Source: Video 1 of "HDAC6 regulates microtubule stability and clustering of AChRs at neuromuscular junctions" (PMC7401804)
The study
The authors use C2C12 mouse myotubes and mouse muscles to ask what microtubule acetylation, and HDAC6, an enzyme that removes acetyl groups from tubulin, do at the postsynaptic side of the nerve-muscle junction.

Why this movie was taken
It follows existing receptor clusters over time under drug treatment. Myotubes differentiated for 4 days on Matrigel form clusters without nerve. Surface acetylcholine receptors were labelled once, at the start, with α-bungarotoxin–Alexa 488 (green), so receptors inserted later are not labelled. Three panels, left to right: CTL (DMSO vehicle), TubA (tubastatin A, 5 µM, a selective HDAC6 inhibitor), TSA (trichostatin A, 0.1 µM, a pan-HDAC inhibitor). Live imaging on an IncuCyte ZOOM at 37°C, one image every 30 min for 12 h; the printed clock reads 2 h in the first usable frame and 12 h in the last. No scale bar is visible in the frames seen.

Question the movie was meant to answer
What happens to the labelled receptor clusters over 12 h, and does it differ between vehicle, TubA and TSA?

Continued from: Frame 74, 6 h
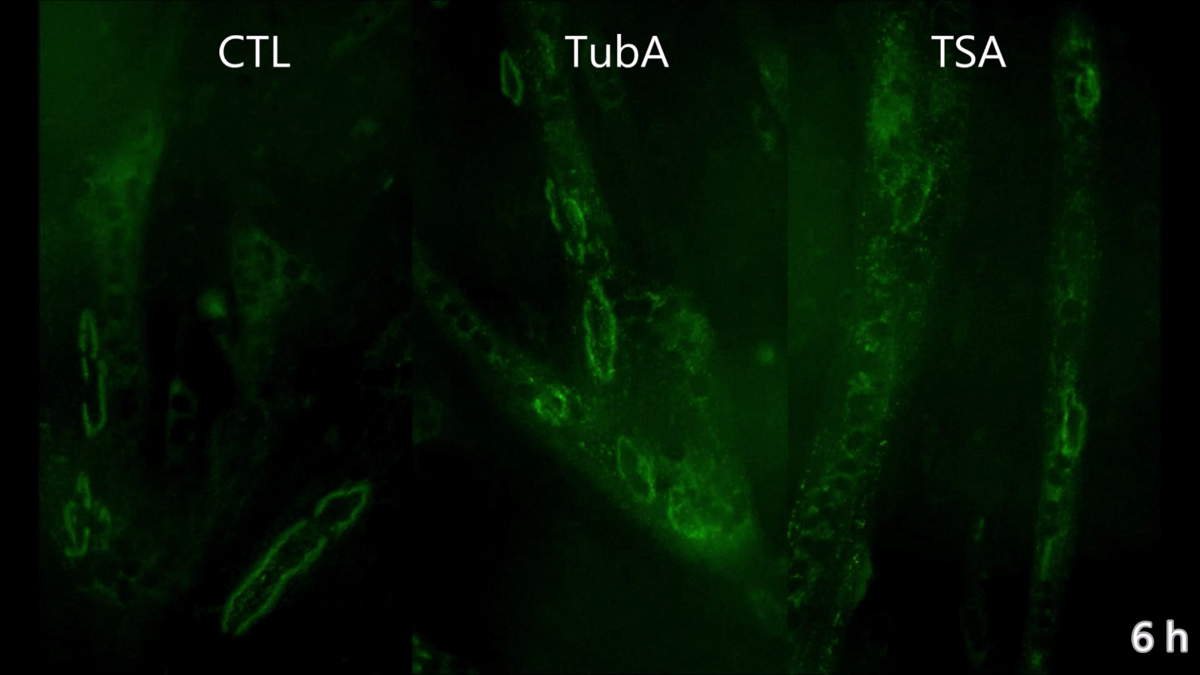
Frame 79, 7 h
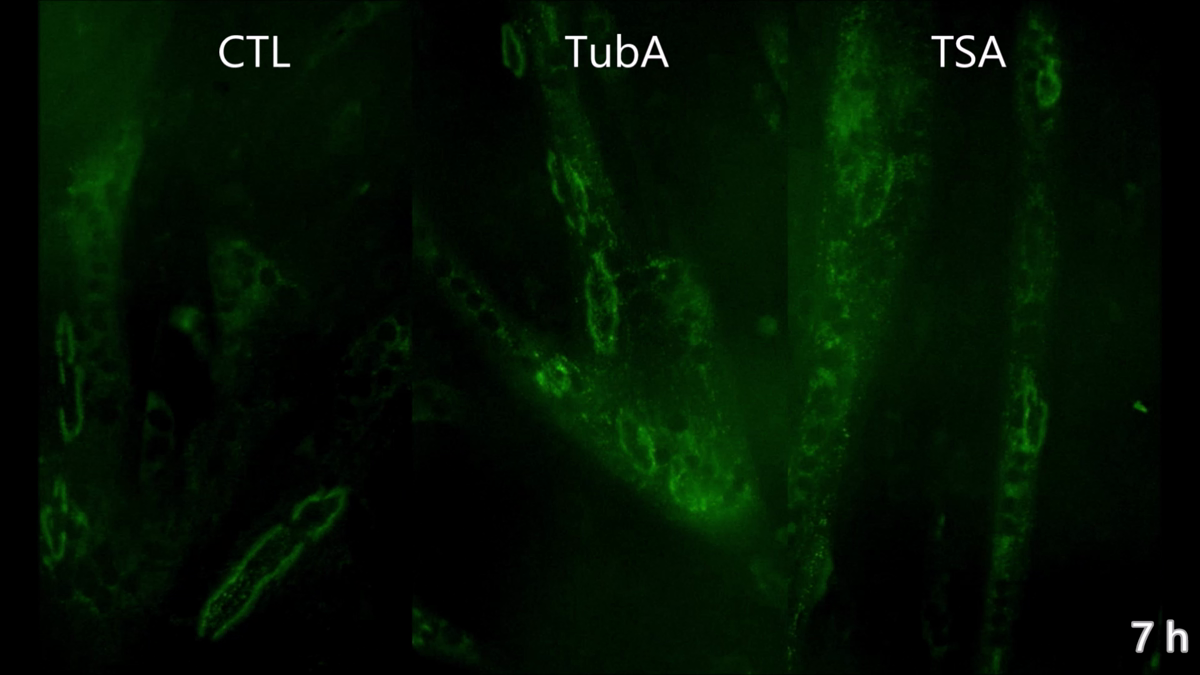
Original receptors remain anchored in most clusters, but the vehicle ring now shows plainly that labelled material gathers inside a cluster without any inhibitor. Spots that have been building in the receptor-poor centre of the larger ring stand out along most of its lower half. They could be receptor microclusters left within the scaffold or endosomes just beneath it. A neighbouring vehicle myotube also shows granular cytoplasm around dark, probably nuclear areas. Puncta are thus not a drug-specific sign; ordinary turnover, autofluorescence and focus probably all contribute.

In TubA, the lower of the paired ovals keeps its curved rim within the rounded myotube end, so the cluster is deformed but not yet dispersed. The long oval above persists with a rougher rim.

In TSA, the wide myotube's upper ring keeps its thin far rim, with a patch of puncta just outside its upper end, while puncta lower down become less distinct. Both narrow-myotube rings survive, so no general drug-induced loss is evident.

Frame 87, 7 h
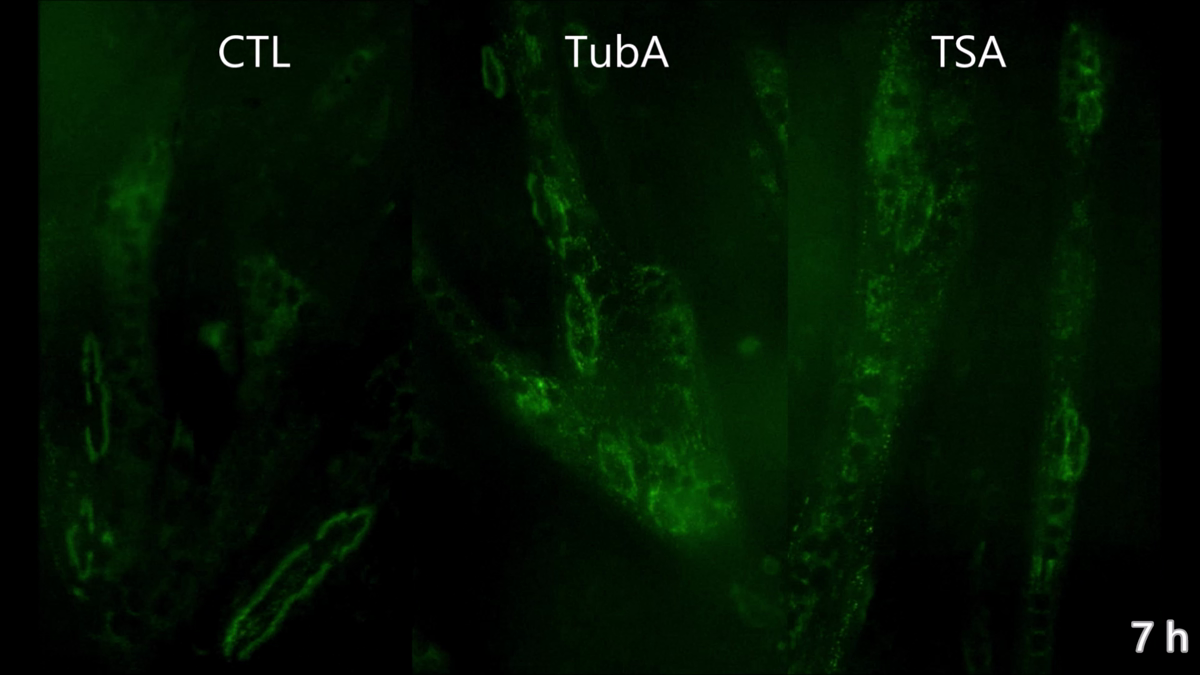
In TubA, receptor clusters near the myotube junction become less ordered, while the scaffold still holds the vehicle rings. The small compact TubA ring loses its receptor-poor centre and becomes a patch of bright spots, and the lower of the paired ovals gives up its curved rim to patches within the rounded end of the myotube. Its neighbour dims and becomes granular, with label inside it, but keeps an oval outline. Weaker rapsyn-actin trapping could let receptors spread into the centre or enter endosomes below it. However, the myotube itself has shortened and thickened here, so membrane deformation, loss of contact with the substrate or local defocus could explain much of this. The long oval nearby keeps its rim, so HDAC6 inhibition has not dismantled clusters generally.

In the lower wide TSA myotube, puncta again stand out around and beside round, probably nuclear areas, so their recent dimming was probably focus rather than clearance. Its upper ring remains recognisable but at less than half its starting contrast, against about three quarters for the vehicle pair; both narrow-myotube rings survive. The paired vehicle rings keep their rims and central spots, so those spots do not herald rapid collapse.

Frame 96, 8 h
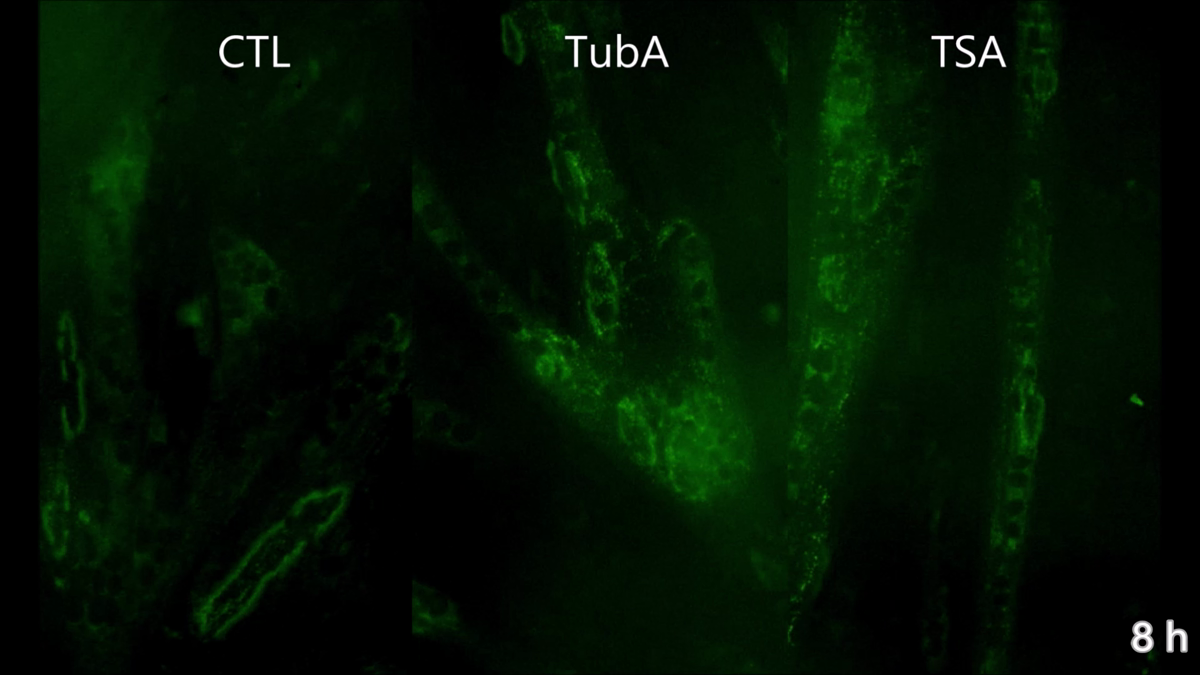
The scaffold in the TubA myotubes keeps part of its organisation near the junction. The smoother of the paired ovals again shows a nearly closed rim, and the small cluster regains a receptor-poor centre, so some of their disorder was focus. The lower partner remains a granular mass in the rounded, nucleus-packed end of the myotube. The long TubA oval changes differently: its rim becomes dimmer and more beaded, and round dark areas separated by a labelled bridge are now clear within it. Receptors may be rearranging around separate perforations, or nuclei and perinuclear endosomes beneath the cluster may be in focus.

In the wide TSA myotube, the upper ring is harder to trace among spots, and puncta line the lower edge. Between that ring and the old mid-myotube streak, where no cluster lay at the start, scattered granules gather into a compact, rounded patch. Because new receptors carry no label, this must be old label collecting, probably in endosomes or lysosomes beside a nucleus, unless it is autofluorescent material. Both narrow-myotube rings persist. The paired vehicle rings also hold, with spots still inside the larger one. Retention still predominates, with possible loss clearest in one TSA myotube.

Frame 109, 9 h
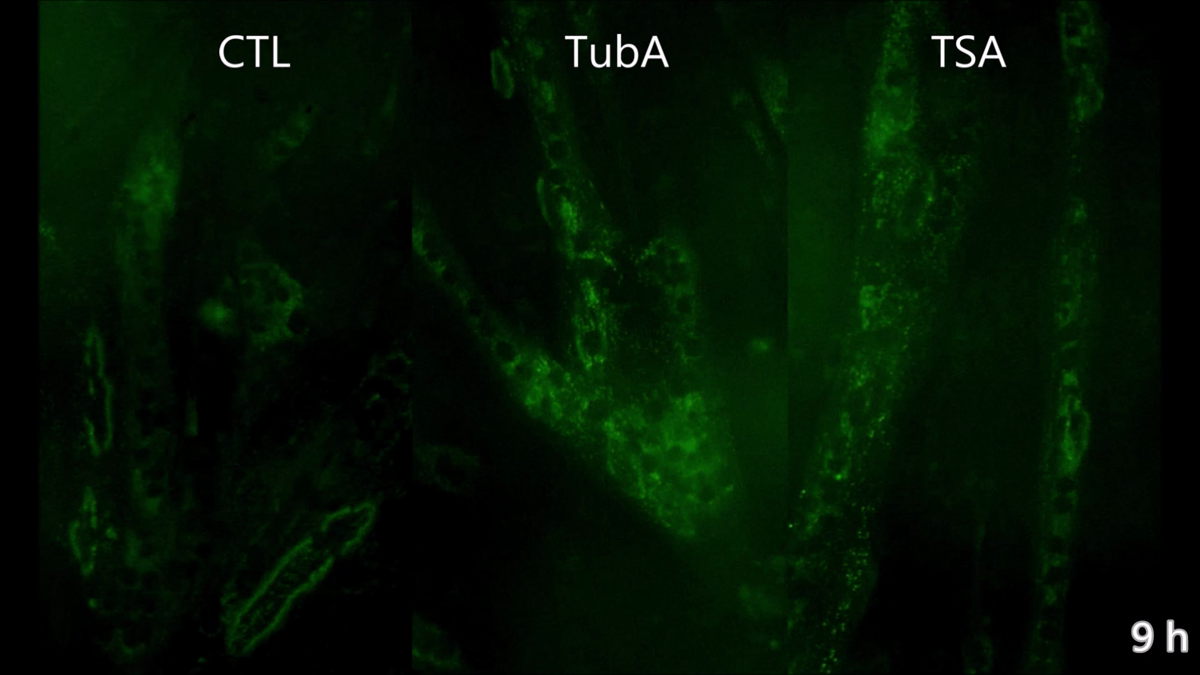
Original receptors in the TubA myotubes lose order, while the vehicle scaffold keeps its larger ring. The smoother of the paired TubA ovals gives way step by step to granules and the small cluster beside it becomes patches, as the end of their myotube completes its rounding into a mass packed with nuclei. Clusters there may be lost because the membrane carrying them detaches and crumples, rather than because receptors escape an intact scaffold. The long oval lies outside that mass, so it is the better test: it holds its two-chambered outline for most of the interval while its rim dims by about a fifth, then narrows and breaks into bright patches around its upper half. Receptors may be escaping weakened rapsyn-actin traps into microclusters or endosomes, though this late change coincides with a field shift. Similar round dark areas line the myotube above, so those inside the oval are more likely nuclei than perforations.

In the wide TSA myotube, the upper ring is barely traceable, the newly gathered patch becomes smaller and angular, and puncta spread through the lower part, which favours dispersal or internalisation. The lower narrow-myotube ring persists, and the upper is patchier. The larger vehicle ring keeps both rims and its central spots, but the smaller one has gaps, so a treatment difference is more plausible but unproven.

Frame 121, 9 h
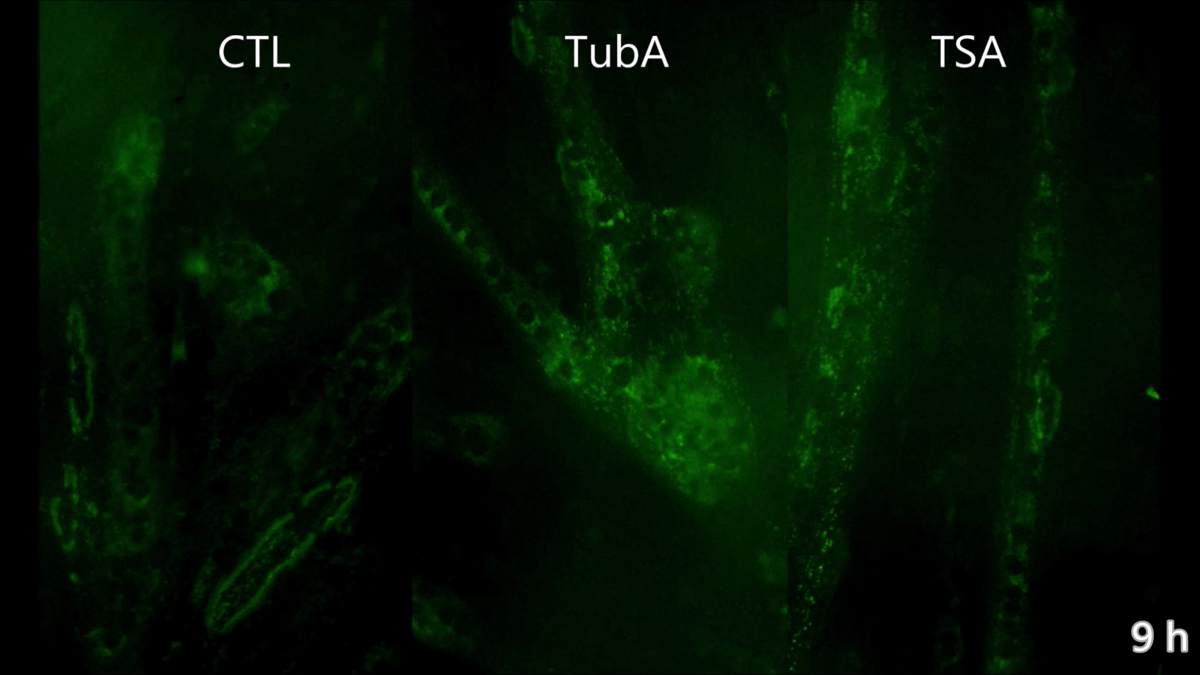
The long TubA oval now loses its organised rim, while the vehicle scaffold still holds receptors in the larger ring. For the first part of the interval that oval keeps a patchy outline, looped around a round dark area at its lower end. It then gives way to a column of granules, and the dark area stays visible without a clear rim, which supports a nucleus rather than a perforation in the cluster. The rim fades over successive images, including one in which the field hardly moves, and ends at roughly a quarter of its starting brightness. Gradual receptor escape from rapsyn-actin traps into microclusters or perinuclear endosomes therefore fits better than sudden defocus.

In the wide TSA myotube, the angular patch becomes a small elongated aggregate among widespread puncta. The narrow myotube's lower ring remains open and recognisable, with label packed beside it, so TSA still has not emptied every cluster. The larger vehicle ring keeps both long rims although its centre is increasingly spotted, and the smaller ring is now broken between its upper edge and outer side. Vehicle clusters therefore also remodel, but none of them is lost as completely as the long TubA oval.

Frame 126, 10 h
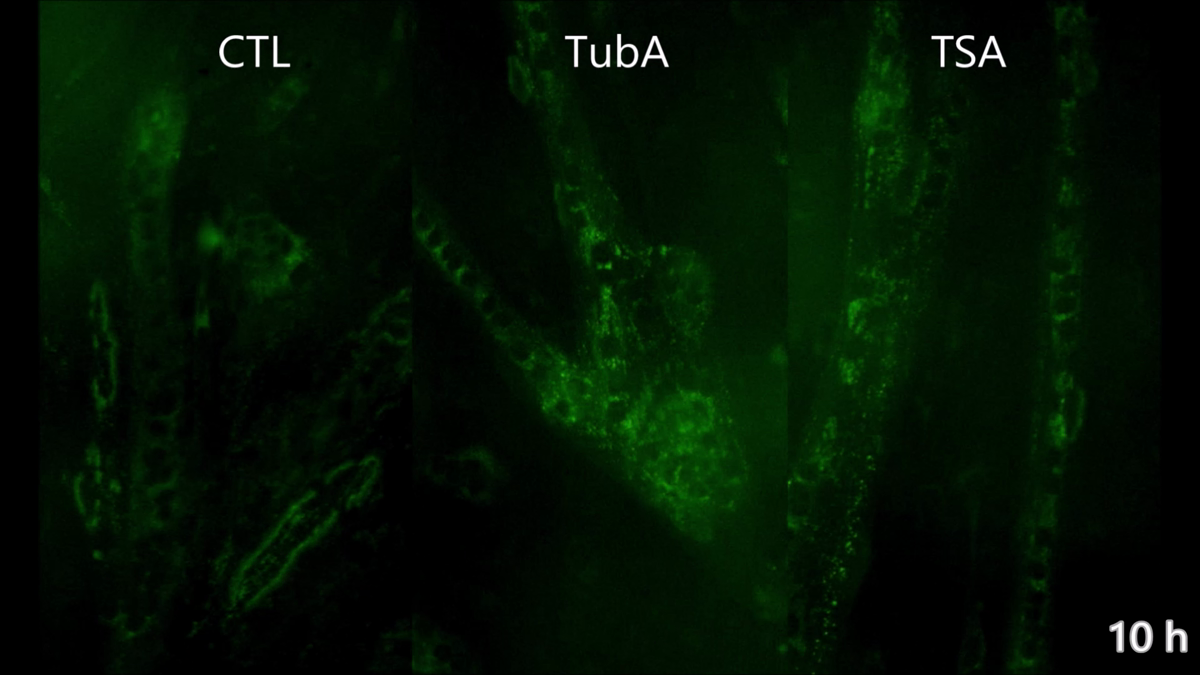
The original TubA receptors remain dispersed rather than returning to a ring, which makes real loss of the long oval more likely. After another field shift its site still holds only a column of granules, now with fine dotted strands fanning down around the dark, probably nuclear area. These could be remnants of the rim, or endosomes aligned along microtubules, which HDAC6 inhibition should leave more acetylated; tubulin is not labelled, so this is a guess. In other muscle cells, transport of internalised receptors in early endosomes did depend on intact microtubules (PMC3934987).

In TSA, label gathers into a bright block between nuclei of the narrow myotube, lying against one side of the lower ring. The ring is still a loop with a dark centre, but dimmer, so receptors may be leaving it while internalised label accumulates next to it. In the wide myotube, the aggregate becomes a hooked patch, and puncta still line the lower edge.

The larger vehicle ring keeps its rims and central spots. On a neighbouring vehicle myotube a smaller ring keeps one curved side, with the opposite side only a dotted line. Vehicle clusters therefore also remodel, but the larger ones still retain receptors better.

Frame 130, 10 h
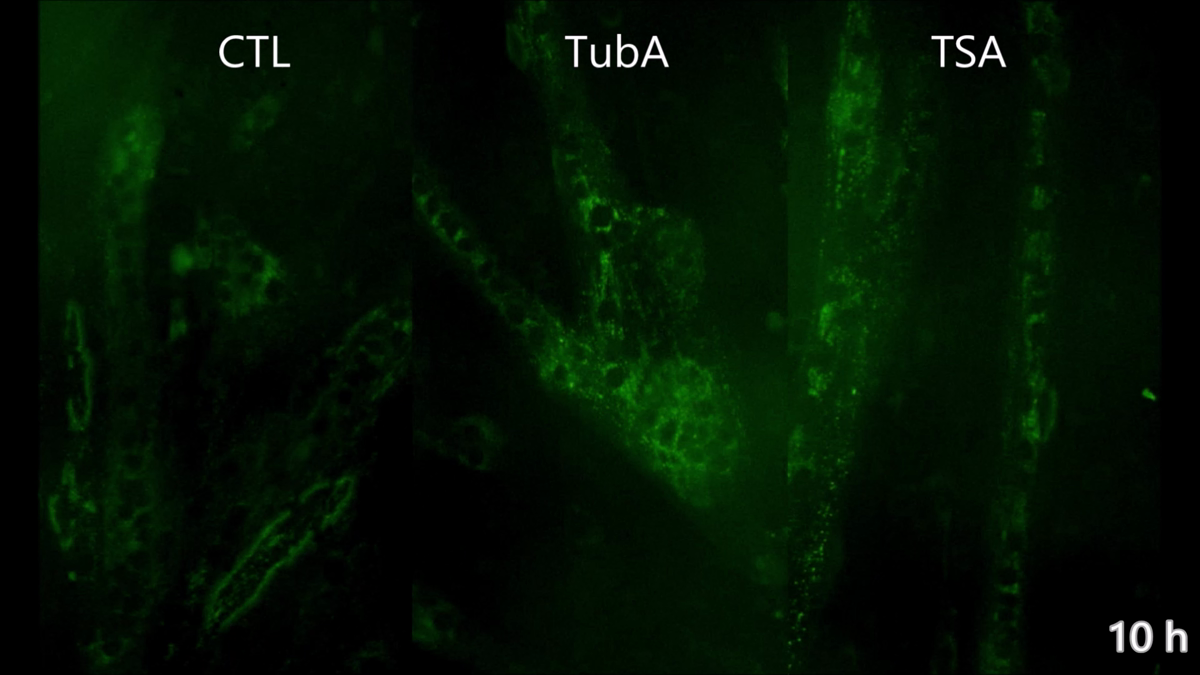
The TubA oval does not reassemble: the original receptors at its site stay in a narrow column of granules over one more image, about 17 min by the clock. The dotted strands fanning around the dark area below also persist, so they are not a momentary focus effect, and either rim remnants or endosomes aligned on microtubules still fit. In the rounded mass at the junction, labelled material now forms a clearer network around round, probably nuclear areas. Perinuclear endosomes could produce this, as could a changed focal plane or autofluorescence.

In TSA, the narrow myotube's lower ring remains a dim loop with a bright block against one side, so its loss has not clearly advanced. The wide myotube's hooked patch becomes more compact, while puncta still line the lower edge.

The vehicle scaffold keeps the larger ring of the pair despite another field shift, with both rims and its central spots. The smaller ring on the neighbouring vehicle myotube still holds its one curved side. This favours better retention in vehicle.

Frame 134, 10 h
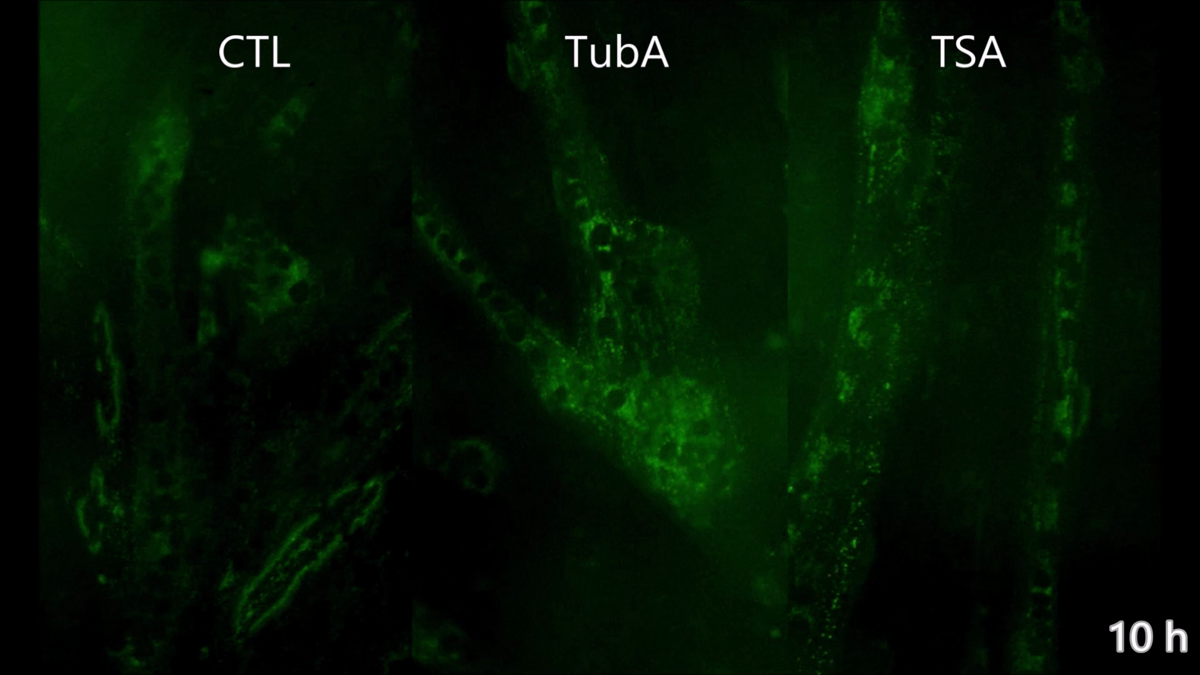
The original receptors do not regroup in the drug-treated myotubes over one more image, about 17 min by the clock. At the former long TubA oval they remain a column of granules with faint strands below, although the field has moved back part of the way, so movement alone does not explain the missing rim. The network in the junction mass blurs again, so its recent sharpening was probably focus rather than endosomes gathering around nuclei.

In the wide TSA myotube, the compact patch takes the form of a thick arc beside a round dark area. The patch gathered hours into the record where no cluster lay at the start, so label held around a nucleus is more likely than a surviving cluster fragment. Puncta persist lower down, and the narrow myotube's lower ring is still a dim loop beside a bright block.

The vehicle scaffold still holds both long rims of the larger ring, and the spots between them brighten. Its receptors may be concentrating in the centre or in endosomes beneath it. The smaller ring of the pair stays broken. Better retention in vehicle still fits, but only for the rims.

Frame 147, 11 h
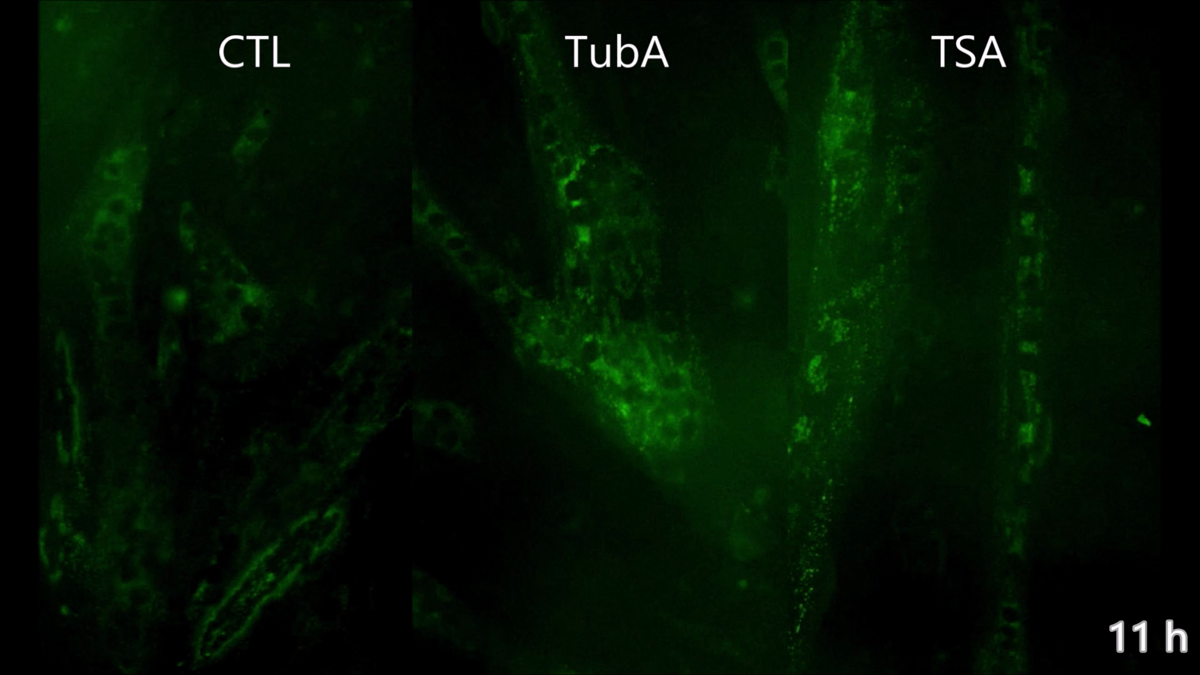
The original receptors in the drug-treated myotubes remain dispersed, and the vehicle scaffold still holds the larger paired ring by both long rims. That ring is now far from receptor-poor inside: the signal between its rims has risen to nearly that of the rims, compared with about a third at the start, when most of it was blur from the rims. Original receptors therefore also redistribute in vehicle, but within the footprint of the cluster. A smaller vehicle loop is reduced mostly to one edge, so vehicle loss also occurs.

In the wide TSA myotube, the thick arc closes early in the interval into a compact granular patch, with at most a notch on one side at the end. Label gathered in endosomes beside a nucleus would fit, with the outline varying with focus. In the narrow TSA myotube, signal now sits mainly in blocks between round, probably nuclear areas, and only a faint arc marks the lower ring. Internalised receptors packed between nuclei could do this, as could autofluorescent cytoplasm brought into focus by the late field shift.

At the former long TubA oval, granules coarsen into a few patches but form no rim, while the dotted strands beside them persist. Better retention of rims in vehicle remains the likelier reading.

